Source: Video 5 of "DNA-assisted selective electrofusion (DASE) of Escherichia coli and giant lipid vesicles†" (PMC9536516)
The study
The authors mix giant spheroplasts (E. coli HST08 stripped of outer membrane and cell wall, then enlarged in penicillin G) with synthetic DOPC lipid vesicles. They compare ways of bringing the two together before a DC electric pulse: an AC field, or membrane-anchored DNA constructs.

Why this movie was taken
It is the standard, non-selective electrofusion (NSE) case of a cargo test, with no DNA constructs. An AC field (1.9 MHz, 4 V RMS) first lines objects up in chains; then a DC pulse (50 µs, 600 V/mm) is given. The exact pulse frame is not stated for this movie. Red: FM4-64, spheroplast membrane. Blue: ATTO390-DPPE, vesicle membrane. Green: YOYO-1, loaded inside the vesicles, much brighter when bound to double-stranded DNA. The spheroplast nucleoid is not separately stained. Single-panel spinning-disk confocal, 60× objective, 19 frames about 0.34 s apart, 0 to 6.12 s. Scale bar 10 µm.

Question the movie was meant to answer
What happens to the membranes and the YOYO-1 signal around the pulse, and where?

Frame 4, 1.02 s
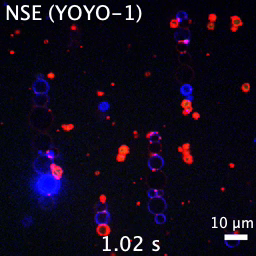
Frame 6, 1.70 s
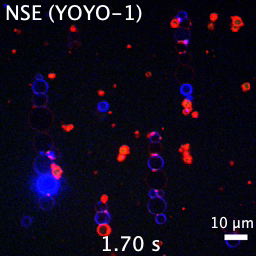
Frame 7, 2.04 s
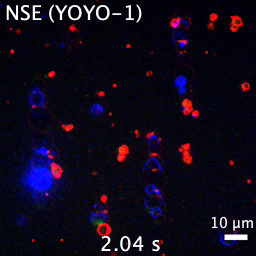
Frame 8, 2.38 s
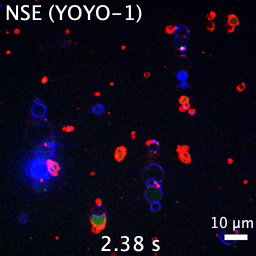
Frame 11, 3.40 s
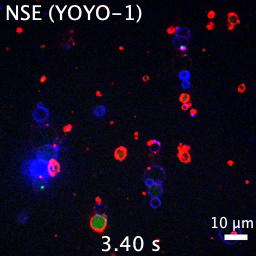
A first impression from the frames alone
Nucleic acid seems to move from the spheroplast into the vesicle before dye fills the spheroplast side. Seen: YOYO-1 first appears at the contact (2.04 s). At 2.38 s it fills the vesicle side, while the spheroplast is a smaller, pointed FM4-64-rich cap without matching YOYO-1. The whole body is filled by 3.40 s. Established: YOYO-1 brightens where it binds nucleic acid, so signal in the vesicle lumen means nucleic acid was there. Inference: fusion may have expelled cytoplasm and nucleic acid into the vesicle, driven by spheroplast turgor or membrane tension, rather than dye diffusing into an intact spheroplast. The cargo test assumes the opposite direction. Alternatives are that YOYO-1 in the cap is masked by dense FM4-64 (energy transfer or display mixing), or that the cap had little accessible DNA left.

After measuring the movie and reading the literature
Bacterial nucleic acid enters the vesicle on fusion
In one electrically driven fusion of a wall-less E. coli cell with a lipid vesicle, the DNA dye lights up first on the vesicle side while the bacterial membrane is still a dense cap; the paper already shows this same event, and nothing here shows that the cell squirts its contents out rather than simply opening and mixing.

The claim that the spheroplast expels nucleic acid into the vesicle before dye reaches it is not shown. The test it needs, a stained nucleoid imaged with simultaneous, faster channels in a YOYO-1 fusion, cannot be run here. What is seen, in one event, is that nucleic-acid-dependent dye signal appears first on the vesicle side.

YOYO-1 brightens at the contact at 2.04 s. At 2.38 s it fills the vesicle lumen above a dense, pointed FM4-64 cap, and by 3.06-3.40 s one round green body remains. Two points weaken the stronger reading. The colours are not simultaneous: red in frame 7 is pre-pulse (change 4.65 against a 4.55 baseline, then 10.31), while blue has already changed, in line with one camera and selectable filters. And the near half of the cap carries more green than the same membrane before the pulse (66 against 26), though blur from the lumen may add to it; the far half (30 against 22) is too close to bleed to judge.

As the cap shrinks from 90 to 41 px over frames 8-10, the green lumen grows from 91 to 136 px without dimming, and pooled volumes agree to about 10% in radius, a loose check. This fits opening and mixing, but one optical plane cannot exclude flow.

Other movies give a mixed picture. Signal on the vesicle side within about a frame is clear in 3 of 5 and ambiguous in 2; a dense cap appears in 2 of 5; emptying of a stained spheroplast ahead of the vesicle is shown in none. In the best SYTO41 case the maximum stays on the spheroplast side while signal spreads over 1-2 s, yet that side also drops from about 245 to 75 in two frames, which spreading in the plane does not fully account for. One L-DASE fusion fills within a frame without a cap. Post-pulse green is not specific either: unfused L-DASE vesicles gain rims, and a second-chain vesicle here brightens weakly.

The paper shows this very event in Fig. S8, sampled inside the vesicle, plots nucleoid spread toward the vesicle in Fig. 6 and states transfer of genetic material to the hybrid cell. Osmotic and tension effects on flow were considered before for HeLa-vesicle fusion. Fig. 5, S3-S5 and S9 were read only as captions.

I conclude that entry of nucleic acid into the vesicle is real and already published. Two-way mixing with a lagging membrane is the likeliest cause (about 65%), expulsion remains possible (about 25%), and neither mechanism has been tested.

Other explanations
Bulk expulsion of cytoplasm and nucleic acid into the vesicle (about 25%). For: spheroplast lumen collapsed to a cap within a frame; vesicle lumen nearly uniform at 2.38 s, fast for an intact chromosome (inference); s004 looks alike; in s003 SYTO41 fills the fused body within one frame. Against: s012 profile order; green area at 2.38 s is not clearly larger than the pre-pulse vesicle interior (estimate); no collapsed cap in s003; small RNA or DNA fragments and free dye can mix by diffusion at this scale. Pressure, tension and flow were not measured.
YOYO-1 in the cap masked by dense FM4-64, energy transfer or colour mixing: likely contributes for the far half of the cap (about 50%); not testable in an RGB movie with 10-30 units of bleed.
Channel timing: shown for frame 7; size unknown for frame 8.
Signal without fusion to this spheroplast: under 5%, since FM4-64 spreads round the fused body by frames 8-9. But post-pulse green is not exclusive to such fusions: in s004 many unfused vesicles gain green rims, plausibly YOYO-1 on the anchored DNA linkers (untested), and a second-chain vesicle brightens weakly in the main movie.

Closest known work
PMC9536516 (source; opened, relevant sections read): same event and same reading that nucleic acid spreads into the vesicle. What is left: only the transient dense cap at 2.38 s (1 event, plus 2 of 5 other movies with a cap of some kind) and an untested driving force.
PMC4167692 (opened in passages): HeLa-vesicle electrofusion; says balanced osmotic pressure could prevent unpredictable cytosolic flow and that surface tension is greater on the cell side. Differs in cell type, cargo direction and absence of nucleoid tracking during fusion.
PMC11164401 and PMC10179211 (openings only): vesicle-vesicle fusion, no bacteria. PMC7264237 (opening only): enlarged spheroplasts contain vacuoles.

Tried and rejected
Frame 7 as green beside an intact spheroplast: rejected, red plane is pre-pulse. A cap wholly without YOYO-1: not supported, near half raised above its pre-pulse level, though blur may contribute. s012 as support for expulsion: profiles keep the maximum on the spheroplast side, although that side also loses about 70% of its signal in two frames. Field-wide red-to-green bleed estimate was contaminated by white overlay text; the same spheroplast before the pulse was used instead. Late circle fits (frames 17-19) are smaller and may include focus change. First script failed. The paper's view that YOYO-1 and DNA hardly leak is not general: in s008 and s012 SYTO41 also appears outside neighbouring spheroplasts.

